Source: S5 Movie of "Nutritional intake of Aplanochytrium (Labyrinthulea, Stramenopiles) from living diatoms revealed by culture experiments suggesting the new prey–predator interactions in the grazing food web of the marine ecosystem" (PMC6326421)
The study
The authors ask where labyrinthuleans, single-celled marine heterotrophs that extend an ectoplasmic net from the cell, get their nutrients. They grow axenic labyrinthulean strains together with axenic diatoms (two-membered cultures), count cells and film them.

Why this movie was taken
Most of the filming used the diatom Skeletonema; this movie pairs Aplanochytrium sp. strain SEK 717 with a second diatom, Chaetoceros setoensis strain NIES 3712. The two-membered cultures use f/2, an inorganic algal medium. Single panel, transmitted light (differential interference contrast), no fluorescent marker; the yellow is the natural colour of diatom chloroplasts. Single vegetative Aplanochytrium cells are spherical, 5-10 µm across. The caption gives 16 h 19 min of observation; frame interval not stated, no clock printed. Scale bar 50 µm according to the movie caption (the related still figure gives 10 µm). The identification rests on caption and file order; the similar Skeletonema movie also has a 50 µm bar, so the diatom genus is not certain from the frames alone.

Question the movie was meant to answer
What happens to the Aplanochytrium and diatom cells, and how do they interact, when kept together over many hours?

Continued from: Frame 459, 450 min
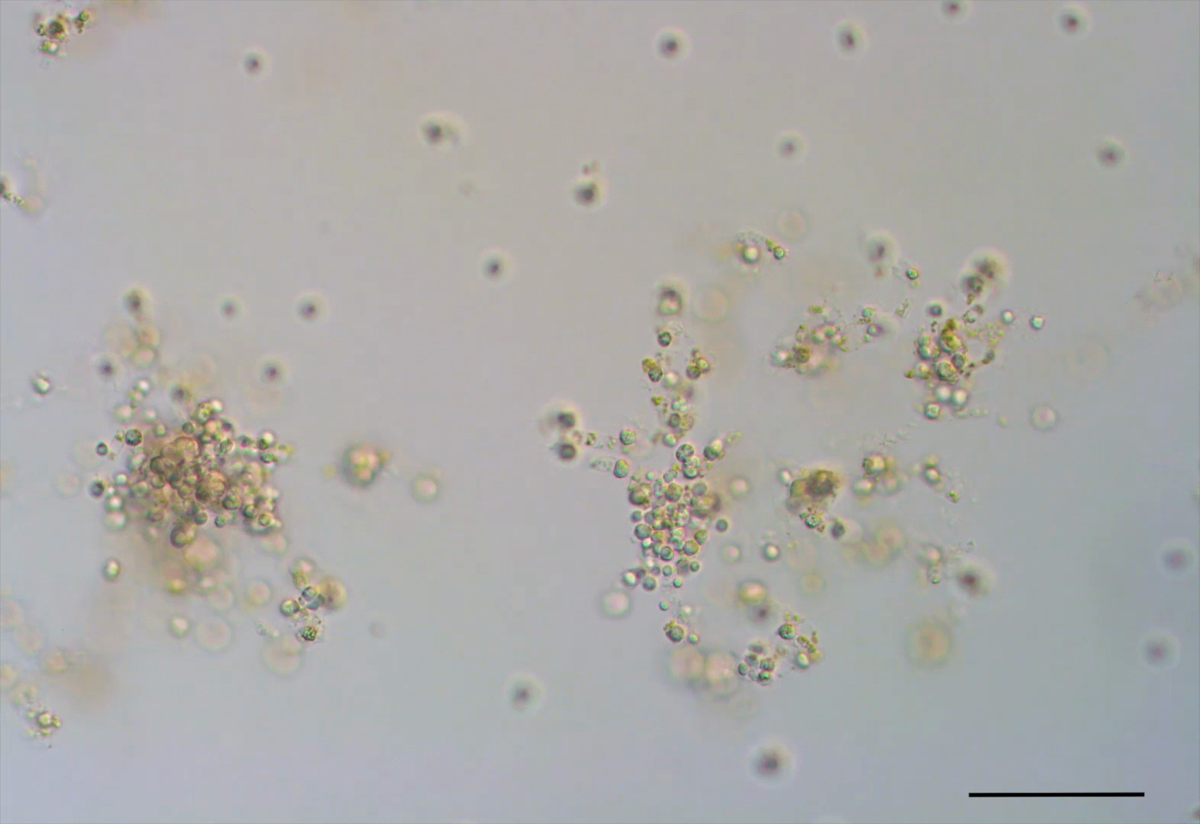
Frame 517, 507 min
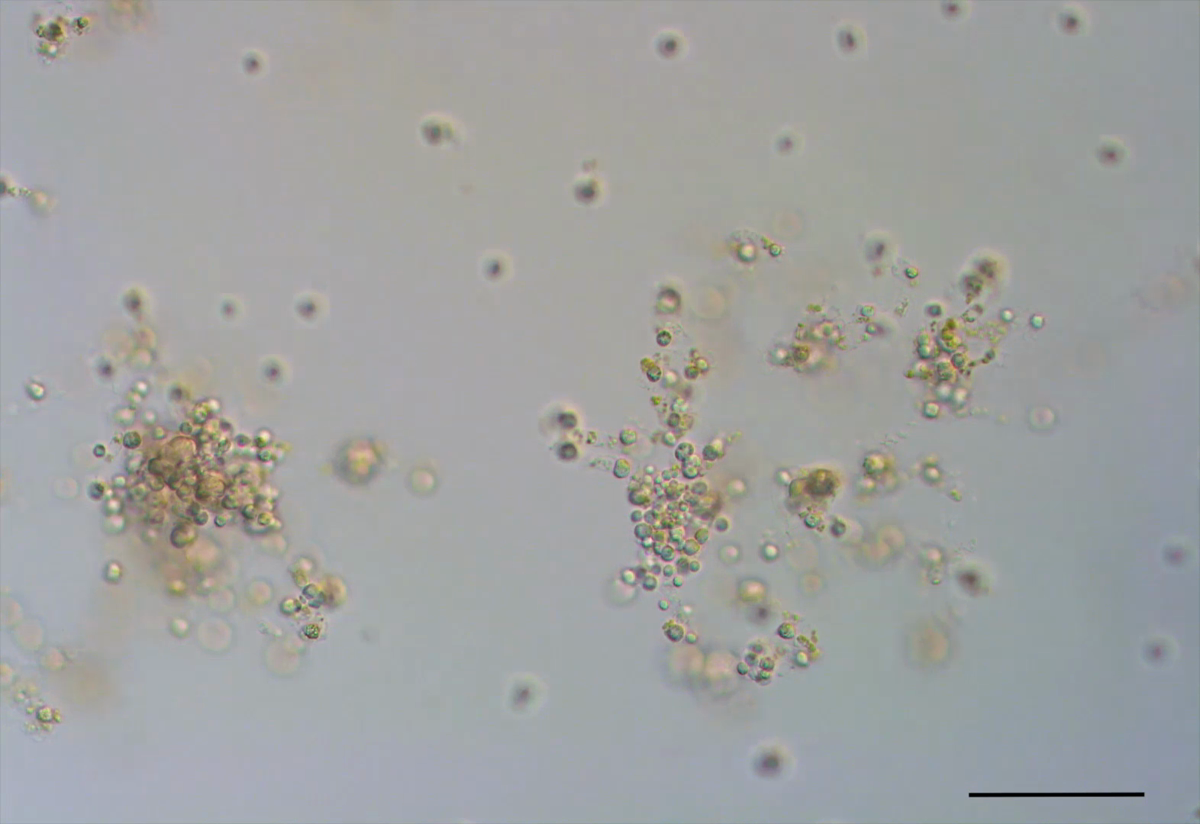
Aplanochytrium keeps its aggregates almost still: over this hour they capture no new diatoms, and the central cluster keeps almost the same arrangement of spheres. The spheres that had enlarged over the previous two hours keep their size or gain only slightly, which is too little to measure surely in an hour but fits continued slow feeding better than starvation. Yellow remains persist in the column above the central cluster and in the right-hand groups, so further breakdown of pigment is too slow to see here.

A large rounded cell in the central cluster turns from smooth to knobbly between about 456 and 509 min. It may be starting to divide inside its own outline, although small cells lying over it could look the same, and I can count no daughters.

The solitary, unfocused cells between the clusters also barely move. Freely suspended cells of this size should wander or sink noticeably in an hour, so these are probably attached to a surface or held in mucilage or net, at a different depth from the focused cells. Being alone does not make them free to join a feeding group. In the left clump, the larger rounded bodies look fuller and smoother; growth could explain this, though a slight focus change also contributes.

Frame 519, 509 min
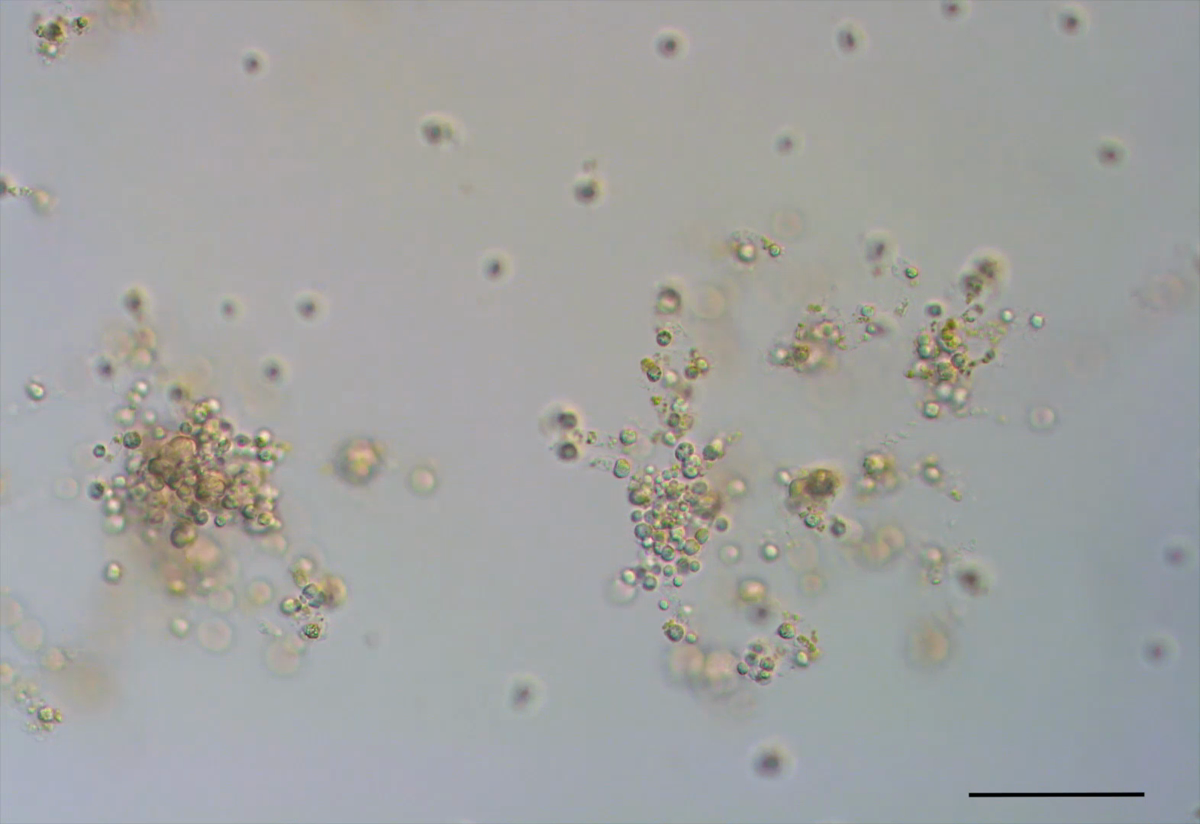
Aplanochytrium remains in its holding phase, with no visible change in its feeding aggregates over these two minutes. The spheres around the left clump, those in the central cluster and the solitary cells between them all keep their places, and the yellow diatom remains are no paler or smaller.

Two minutes is too short to judge digestion or growth, but it says something about movement. Labyrinthuleans gliding on their nets can cover micrometres or more per minute, so active travel should show as small displacements, and I find none. The cells are therefore probably anchored and not foraging at this moment, consistent with the preceding hours. Whether they are absorbing diatom products or have run short of fresh prey stays open, because stillness fits both.

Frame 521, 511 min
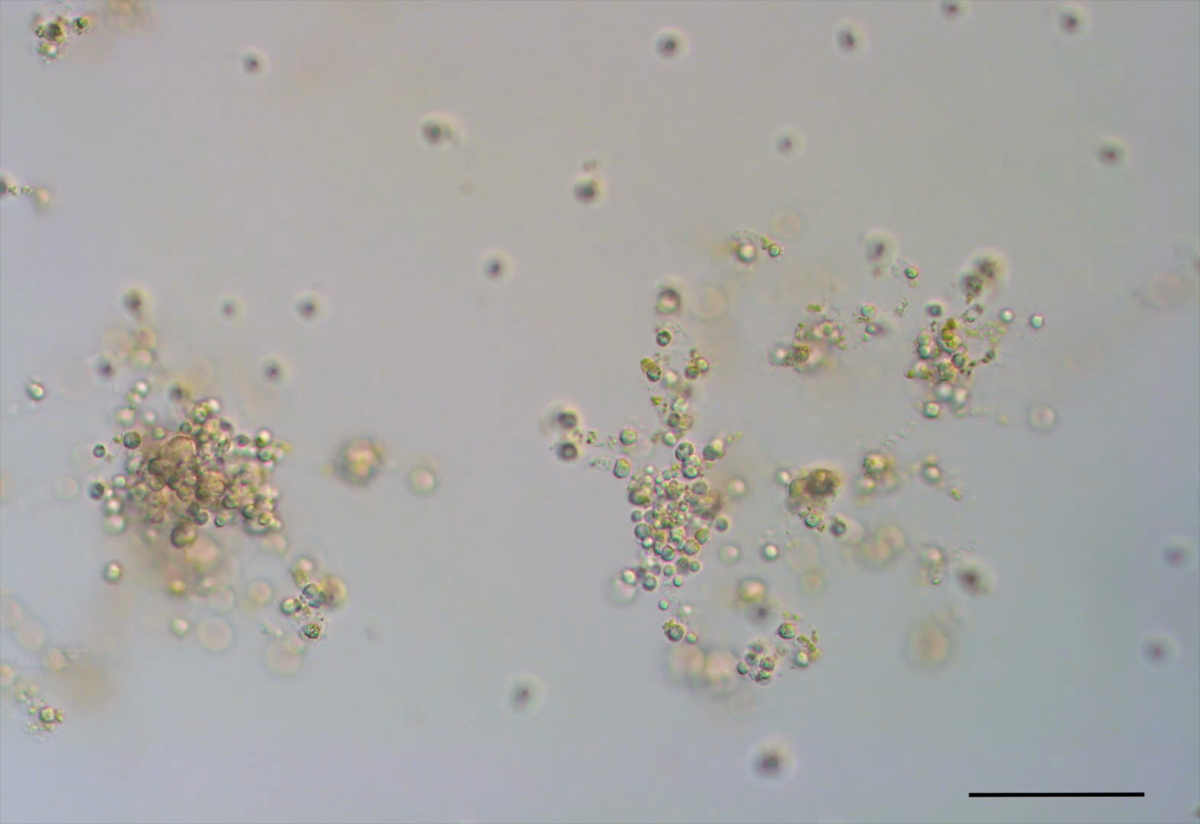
Aplanochytrium stays in its holding phase, with no visible capture, release, division or further breakdown of diatoms over these two minutes. The spheres in both large aggregates, the unfocused rosette with its small partner and the solitary cells all keep their places. The slight overall brightening is a lighting change, not loss of diatom pigment.

On the near flank of the central cluster, a few spheres still lie beside short, pale, granular outlines, probably diatom cells that have lost most of their contents. If so, Aplanochytrium can remain beside largely spent prey, perhaps absorbing what is left, but these frames cannot show uptake or who emptied those cells.

I leaned too far toward anchoring in the last note: cells that have simply settled on a surface and stopped gliding would be just as still.

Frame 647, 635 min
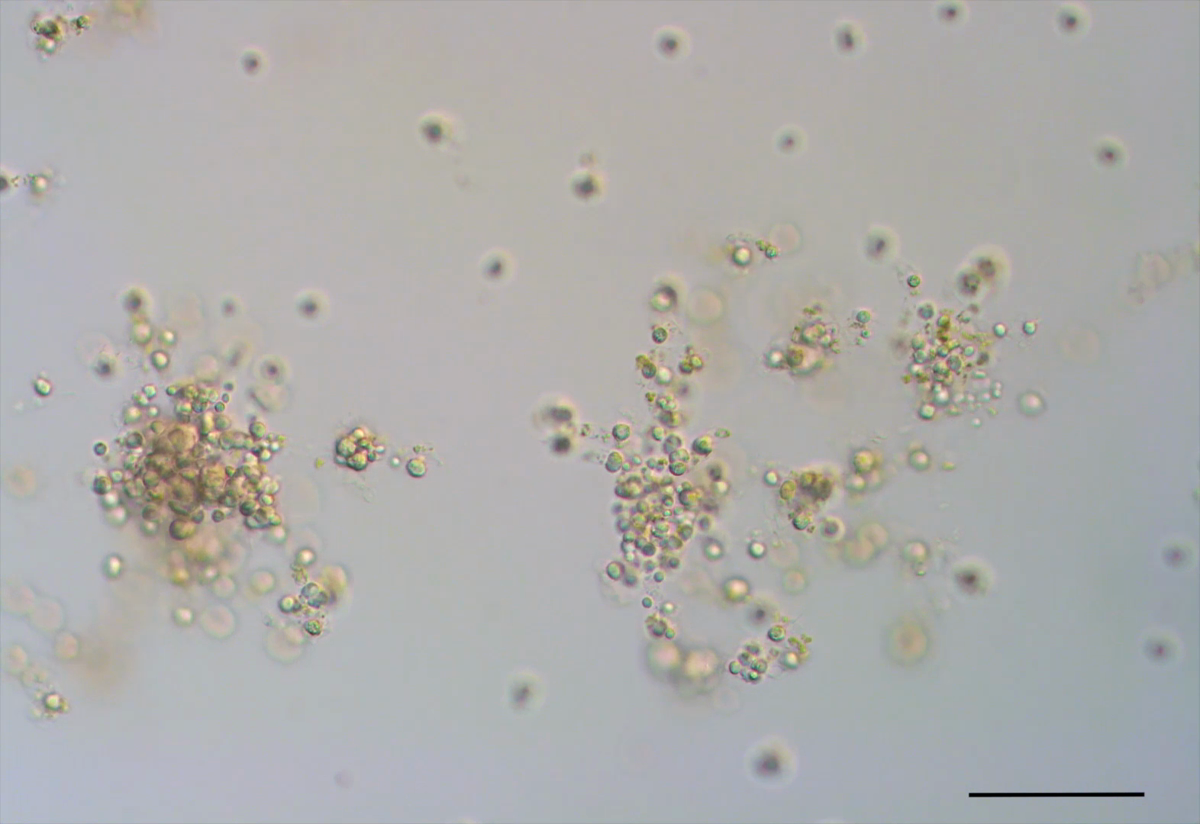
Aplanochytrium now ends its quiet phase: the first cells break up and their small products move away. On the lower side of the right-hand group, one rounded body stays whole until about 602 min, breaks into several small bodies within a few minutes, and by 635 min at least six lie spread over about 10 µm. The sphere next to it does not change, so this is not a focus effect. It looks like a cell releasing spores or daughters, although the body is blurred beforehand and its internal divisions are not resolved.

At the upper edge of the left clump, small dark bodies come off from about 607 min and move outward in short strings, reaching about 12 µm by 631 min, while the larger solitary cells around them stay put. In the central cluster, a sphere that had been enlarging beside a pale diatom outline becomes two-lobed by about 625 min. Growth before splitting fits cells that have been living on diatom material during the still hours.

The rosette and its partner come back into focus together, gradually from about 573 min, so the rosette's earlier smooth look was defocus, not fusion. The central cluster moves about 4 µm toward the left clump and the right-hand groups about 1 µm, without the solitary cells: slow settling or weak tension in a shared net could do this. Yellow diatom remains persist, with no new capture.

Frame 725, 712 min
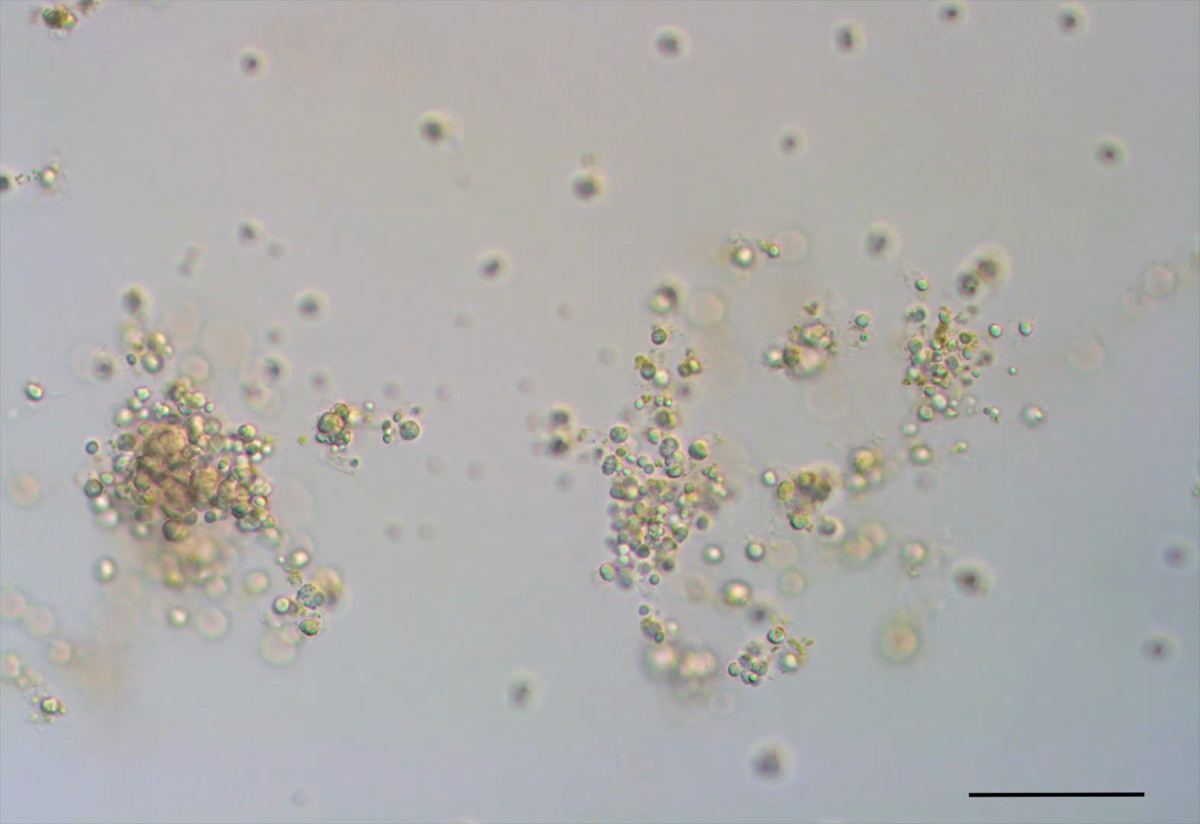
Aplanochytrium is dividing and dispersing. In the central cluster, the two-lobed sphere beside a pale diatom outline cleaves in place: by about 660 min it has three parts, and by about 680 to 712 min four or more lie within nearly the same outline. Small depth changes cannot explain this, because the neighbouring sphere stays single and equally sharp. These are probably daughters or spores, made after hours beside the diatoms.

Small bodies keep leaving the aggregates. Above the left clump they blur into another depth, and by 712 min the farthest are about 40 µm from its edge, while neighbouring solitary cells stay put, so bulk flow is unlikely. Between the rosette and its partner, small spheres bridge the gap by about 661 min; two small bodies then emerge beside the partner and travel together some 15 µm into open water between about 678 and 712 min. A few cells also sit just outside the right-hand group. Slow gliding on unseen net threads fits this outward movement.

Bodies countable in the open water rise from about 20 to 30 over the hour. Their small size fits new daughters or spores better than departing feeding cells, although some existing small cells may be leaving too. Prey depletion is a plausible trigger, but yellow remains persist in all the groups.

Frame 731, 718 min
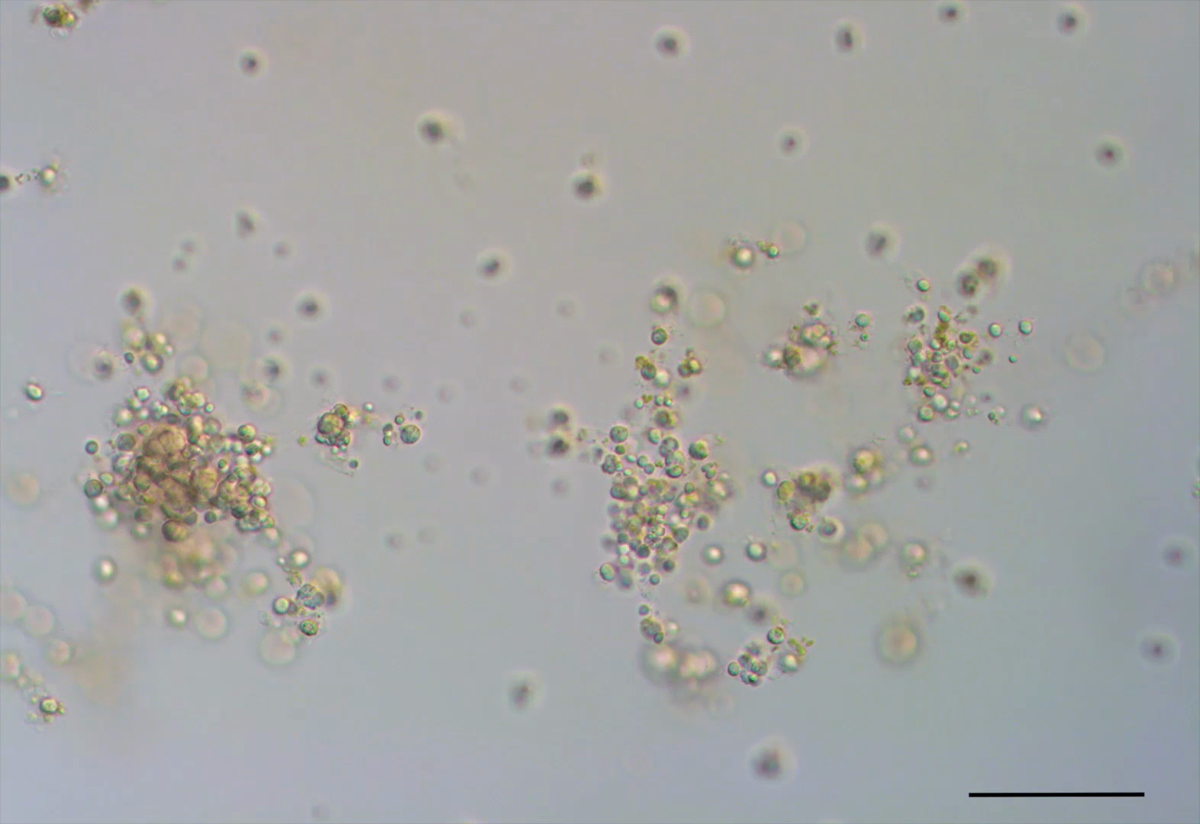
Aplanochytrium is probably still dispersing as small bodies, while the feeding aggregates stay put. Above the left clump, several blurred small bodies edge farther outward, by roughly 2 to 3 µm in six minutes, and another near the lower edge of the field travels several micrometres, while the larger solitary cells hold still. Between the rosette and the central cluster, the faint bodies shift only a micrometre or two, some in opposite directions, so one common current cannot explain them.

These steps are smaller than free wandering would give: by Brownian motion, unattached bodies about 3 µm wide should typically move some 10 µm or more in this time. The cells are therefore probably restrained by a surface, net or mucilage, and the shared outward direction above the clump fits slow gliding on unseen threads. Defocus makes their true size uncertain, and weak local drift could also carry neighbours together.

The central cluster, rosette and right-hand groups otherwise hold their cells and yellow remains, with no visible capture and no new splitting in six minutes. Most of the small bodies are probably daughters or spores of cells that split earlier, though existing small cells may be among them.

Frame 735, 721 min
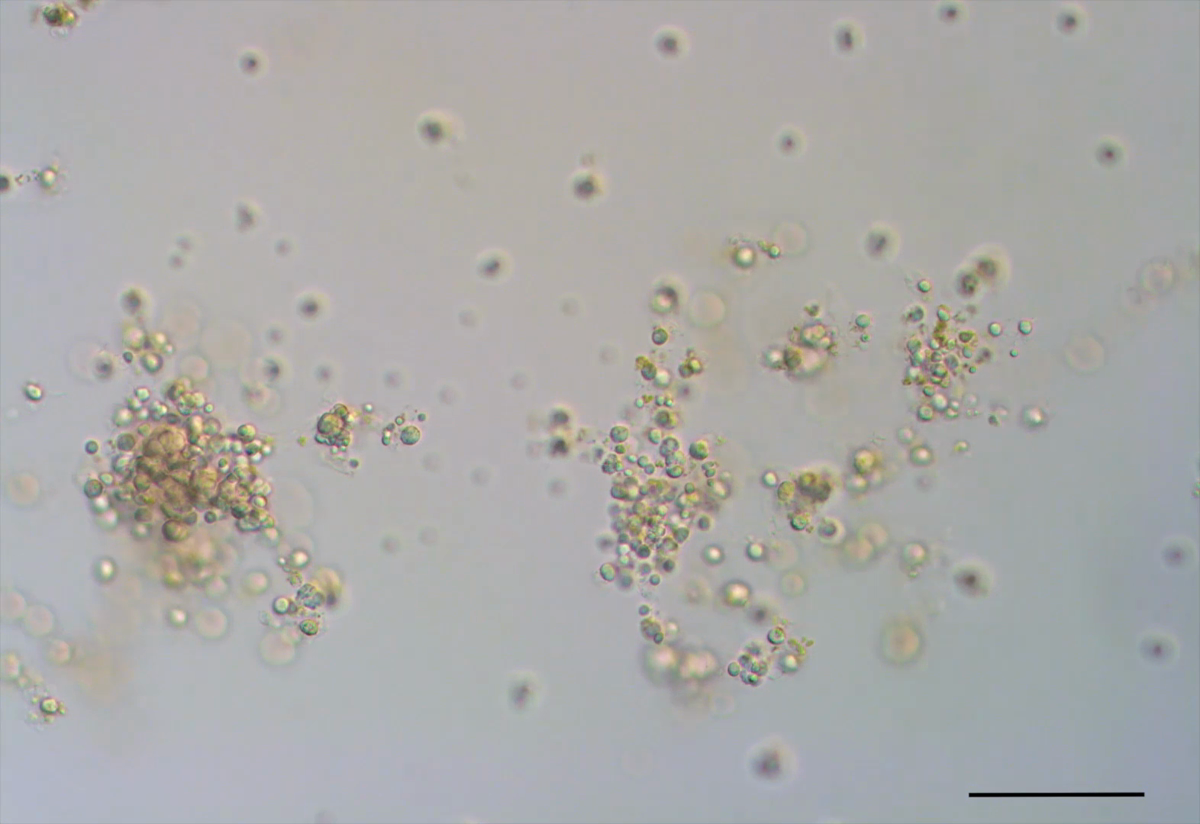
Aplanochytrium probably continues to disperse slowly, while its feeding aggregates hold their cells and yellow diatom remains. Above the left clump, the paired small bodies and a nearby blurred cell move another 1 to 2 µm outward in three minutes, continuing their earlier direction as the larger solitary cells stay put. Between the rosette and the central cluster, the faint bodies make similar or smaller shifts without a common direction.

Unattached bodies of this size would typically wander several micrometres in three minutes, so the small, persistent outward steps again fit cells held by a surface, net or mucilage and gliding slowly on unseen threads. Weak local drift could still carry neighbours together. I see no capture or new splitting in so short a time.

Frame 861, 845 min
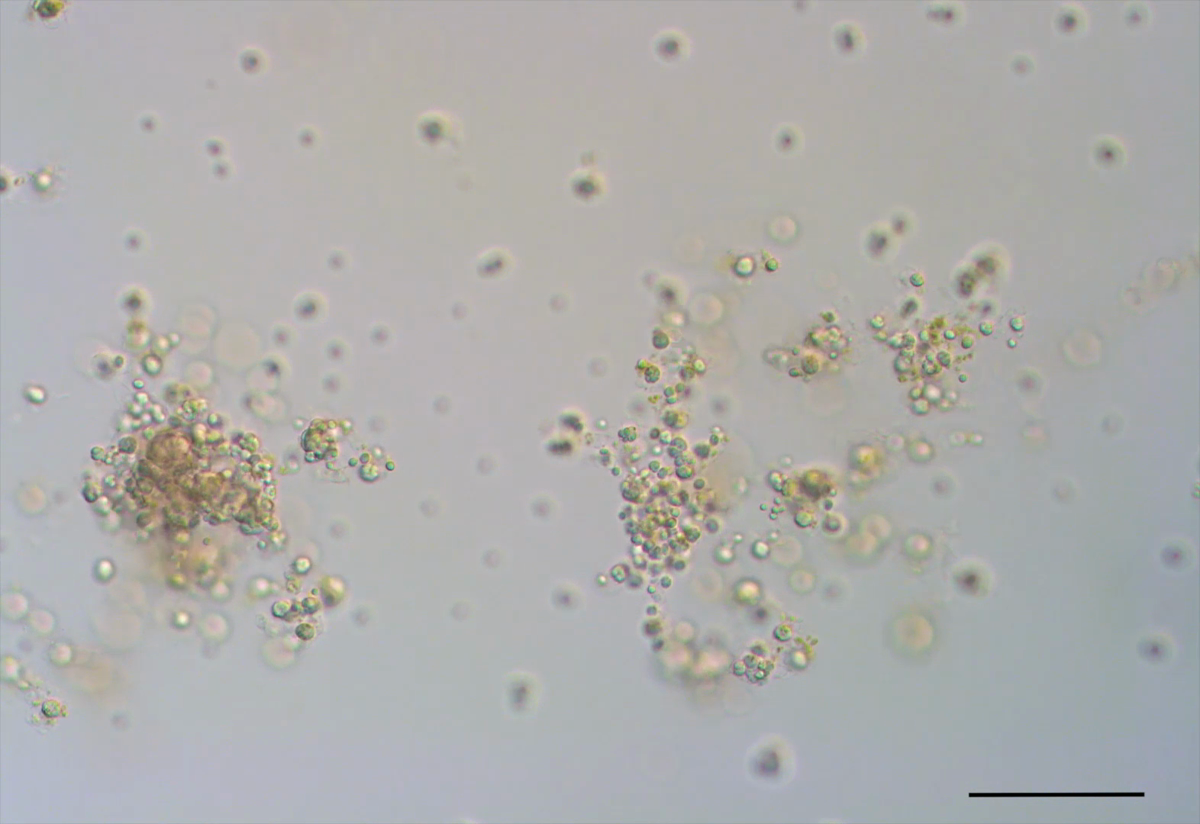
Aplanochytrium is multiplying inside its feeding groups while small cells keep moving out. In the central cluster one mother can be followed: a cell already partitioned into about four loosens into a short row of small spheres by about 769 min. Beside it, a large rounded body becomes covered with small spheres by about 782 min, and the single sphere above shows about four compartments by 826 to 845 min, all while the neighbouring cells stay equally sharp. On the upper flank of the left clump, a tight group of smaller spheres appears by about 783 min. The rosette's partner looks lobed after about 825 min.

In the left clump, the largest brownish body shows radiating internal partitions between about 737 and 826 min. It is probably an enlarged Aplanochytrium cell cleaving into spores, of the kind seen in the related spore-formation film, rather than a diatom breaking down, although it lies deep in pigmented material and later blurs.

Above the left clump, small bodies keep moving outward, some by about 20 µm, while larger solitary cells stay put; more appear between the aggregates. This supports slow dispersal over a common current. Diatom-derived carbon is the only obvious source for this multiplication, but its path is not traced.

